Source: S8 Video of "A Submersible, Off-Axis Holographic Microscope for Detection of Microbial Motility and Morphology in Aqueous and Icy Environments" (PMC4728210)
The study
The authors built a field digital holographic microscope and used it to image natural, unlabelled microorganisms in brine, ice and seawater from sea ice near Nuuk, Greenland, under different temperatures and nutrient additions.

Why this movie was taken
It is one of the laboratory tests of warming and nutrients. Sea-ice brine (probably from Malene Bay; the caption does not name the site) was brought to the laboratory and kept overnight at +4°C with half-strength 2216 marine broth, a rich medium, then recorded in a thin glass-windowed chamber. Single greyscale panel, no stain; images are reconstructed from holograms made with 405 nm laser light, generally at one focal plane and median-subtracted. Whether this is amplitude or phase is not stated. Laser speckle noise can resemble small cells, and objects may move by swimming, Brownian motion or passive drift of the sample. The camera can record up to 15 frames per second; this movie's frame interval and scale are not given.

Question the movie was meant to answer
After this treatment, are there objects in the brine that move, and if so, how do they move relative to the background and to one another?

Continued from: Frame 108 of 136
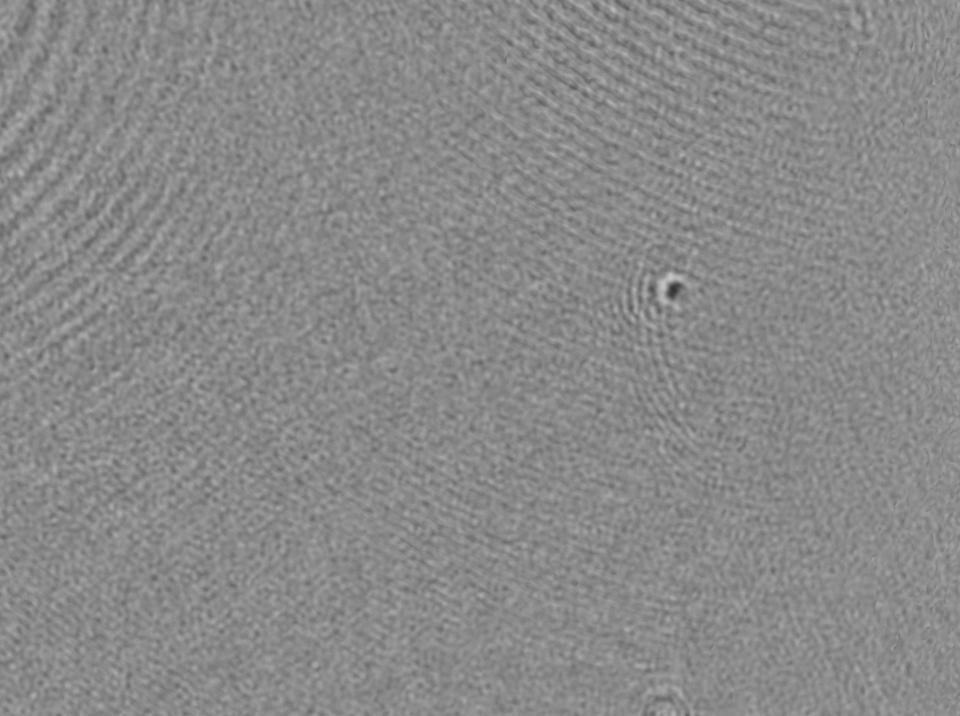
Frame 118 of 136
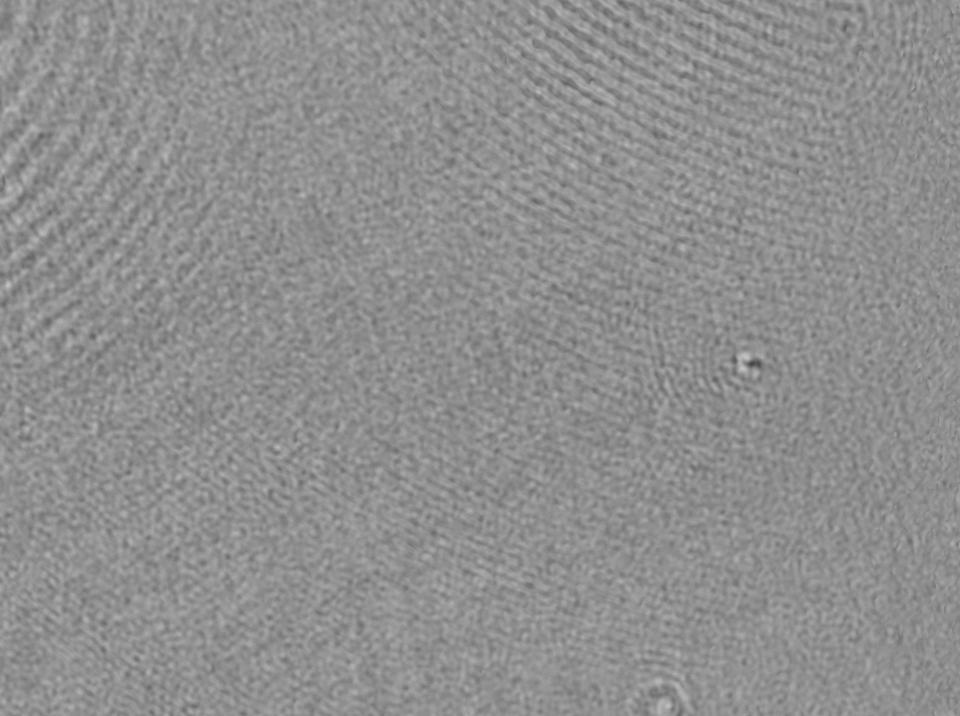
The cell resumes a fast run after the lull in the last note, then reverses once more. It holds a nearly steady heading and speed for about four of its ringed widths, consistent with sustained flagellar thrust. It then backs up within about 15 degrees of its own path, covering about three-quarters of a width. The return looks slow partly because one video frame is repeated; between new frames it moves at about three-quarters of the outward speed, so thrust need not be much weaker in reverse. Retracing so closely suits flagellar motor reversal, but a sharp turn-around by a protist remains possible because no leading end is visible.

Around the reversal, the core shrinks to an intense dark spot, briefly becomes bright and fragmented, turns dark again, and ends as adjoining bright and dark patches. The cell has probably reached or crossed the focal plane. The ringed feature near the edge creeps only slightly while the cell covers several widths both ways, which further weakens sloshing flow as the cause, if it is freely suspended.

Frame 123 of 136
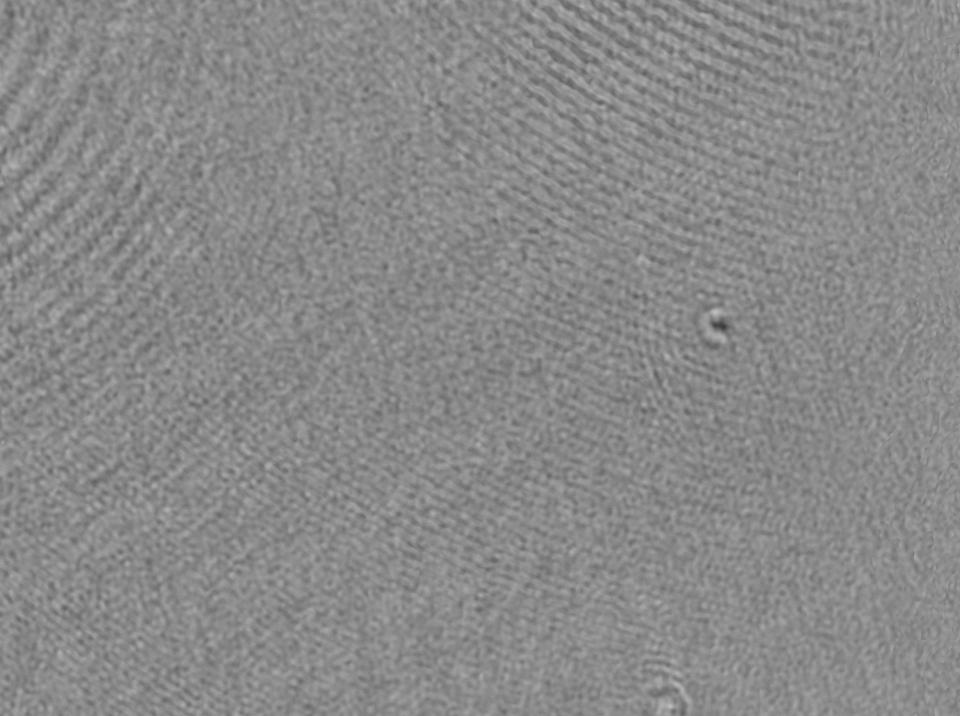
The cell carries its reversal into a sustained return run, so this was more than a brief recoil. It covers about one and a half of its ringed widths over four frames at a nearly even pace, while its heading bends only gently, by some 10 to 20 degrees to one side. In the last frame it shifts back by about a quarter of a width. That could begin another reversal, but it is small enough to owe something to a changing diffraction pattern. Flagellar thrust probably persisted and then faded or redirected; the gentle bend suits slightly asymmetric thrust or a rotating body.

The core quickly becomes dark again within a partial bright rim, then broadens and greys before tightening slightly. The cell has probably left the focal plane on its earlier, dark-core side, making the brief bright phase a close approach or short crossing. The ringed feature near the edge still stays almost in place, adding no sign of sloshing flow.

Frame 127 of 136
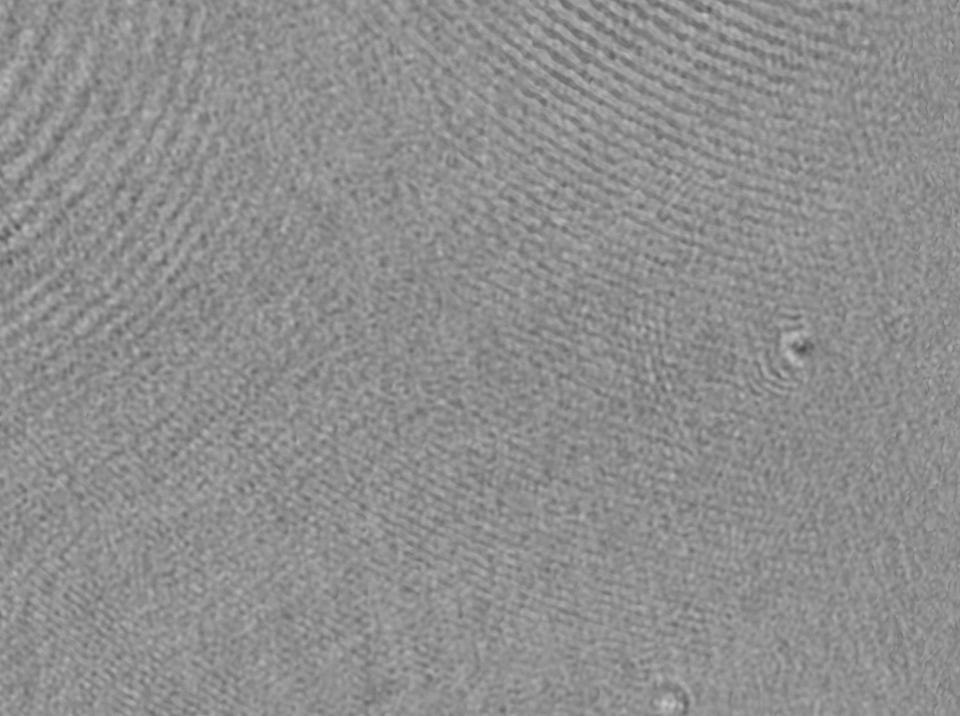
The cell completes another reversal and swims a new, sustained run: the small backward shift in the last note was its start, and the new heading lies about 155 degrees from the previous one. It covers about two of its ringed widths, bending only some 10 degrees. The apparent mid-run dip is a repeated video frame; between new frames the steps are even and then lengthen, about a third longer than in its earlier fast runs. Flagellar thrust is therefore probably sustained and may be stronger, or directed more squarely across the field, unless frame timing is uneven. Taken alone, so straight a run could be drift. The ringed feature near the edge again stays almost in place, which argues against shared flow if it is freely suspended nearby.

The cell probably also moves farther from focus on the same side: its core stays dark but becomes greyer and less compact as curved fringes spread around it. These fringes are diffraction, not a wake or a visible flagellum.

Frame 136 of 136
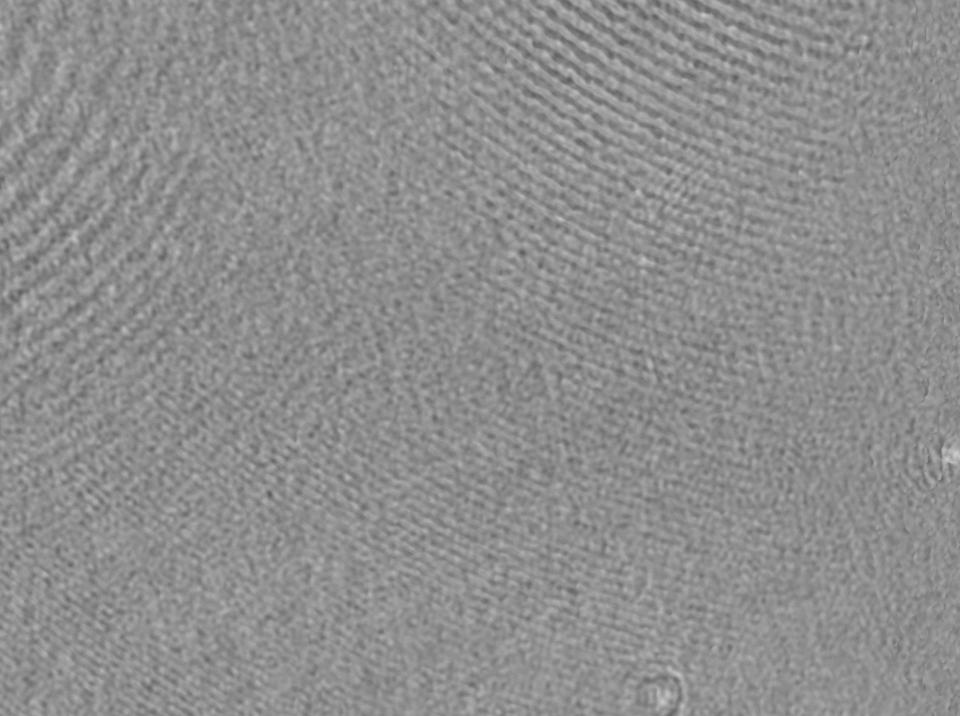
The cell ends the recording in a steady, gently curving run that carries it to the edge of the field. It covers between four and five of its ringed widths at a nearly even pace, without a stall or reversal, while its heading bends by about 20 degrees to one side. Sustained, slightly asymmetric flagellar thrust would explain this, though smooth flow could mimic this stretch alone.

The cell also changes depth: its dark core shrinks beside a bright crescent, then turns bright and fragmented, so it has probably reached or crossed focus again. Clipping at the field's edge makes the last view less certain.

The ringed neighbour continues the slow creep it has shown since it entered, moving less than a quarter of its width, roughly opposite to the cell, as its rings widen. That could be slow fluid drift, sinking or floating, or weak swimming, and Brownian motion is less likely because the direction persists. Either way, the drift it could report is far too slow, and in the wrong direction, to carry the cell.

With the repeated earlier reversals, this makes one actively swimming organism likely after warming and feeding. Without an untreated comparison here, the movie cannot show that the treatment caused it.

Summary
Sea-ice brine microbes live where drag stops a swimmer almost as soon as its thrust ends, so sustained or reversing travel suggests working flagella, although none is resolved here. One compact body, probably a single cell, moves throughout the movie. Times are frame numbers because the interval is unknown, and sixteen frames are exact repeats, so one-frame pauses are not evidence of stalling. The cell turns back about 16, runs to 40, and reverses near 41. It ends that return at 47–48, turns through about 130 degrees and moves more slowly to 67, where it reverses again, retraces its path and curves into a long run. It turns back near 98, 103, 116 and 122, then runs steadily to the field's edge at 136. Its rings and core contrast change repeatedly, so it probably also moves in depth, approaching or crossing focus several times. A second ringed object, recognisable by about 94, creeps slowly and steadily into the field.

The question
The movie answers largely yes for one object. It shifts far relative to the stationary background (compare frames 1, 47, 84, 118 and 136) and makes about seven sharp turn-backs (16, 41, 67, 98, 103, 116, 122), which steady drift or Brownian motion would not readily produce. Swimming is likely. Relative to its ringed neighbour, which creeps persistently at roughly one-thirtieth of the cell's running speed, the cell moves independently. This argues against shared flow, but the neighbour may be at another depth, so local eddies remain possible. Two objects cannot describe the community. No effect of warming or broth can be inferred from this movie; another movie of the study is described as showing rapid swimming in brine kept at −4°C without additions. Later work reports many motile small microbes in Greenland seawater samples after overnight broth at 4°C (PMC11902266).

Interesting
1. The cell repeatedly runs and reverses, nearly retracing its path at 41 and 67. In other work, sea-ice and seawater microbes show run-reverse swimming consistent with a single polar flagellum, though small cells cannot be classed as bacteria or eukaryotes by holography alone (PMC11902266). I am confident of the reversals, not of the mechanism or cell type. High-speed imaging with flagellar staining would identify the leading end and any motor reversal.

2. The cell curves during some runs (67–89, 127–136) while its focus changes. Asymmetric thrust could be giving it a helical or otherwise three-dimensional path, perhaps altered by a nearby wall. Confidence is moderate for depth change and low for a helix. Reconstructing the holograms at many depths would recover the path and its distance from the windows.

3. The ringed neighbour only creeps, in one direction, while the cell swims. It may be a non-motile or resting cell carried by slow drift, so individuals could respond differently to the same conditions, but it could equally be debris. Confidence is low. DNA and viability staining, with tracking of many objects in fed and unfed brine at matched temperatures, would test this.

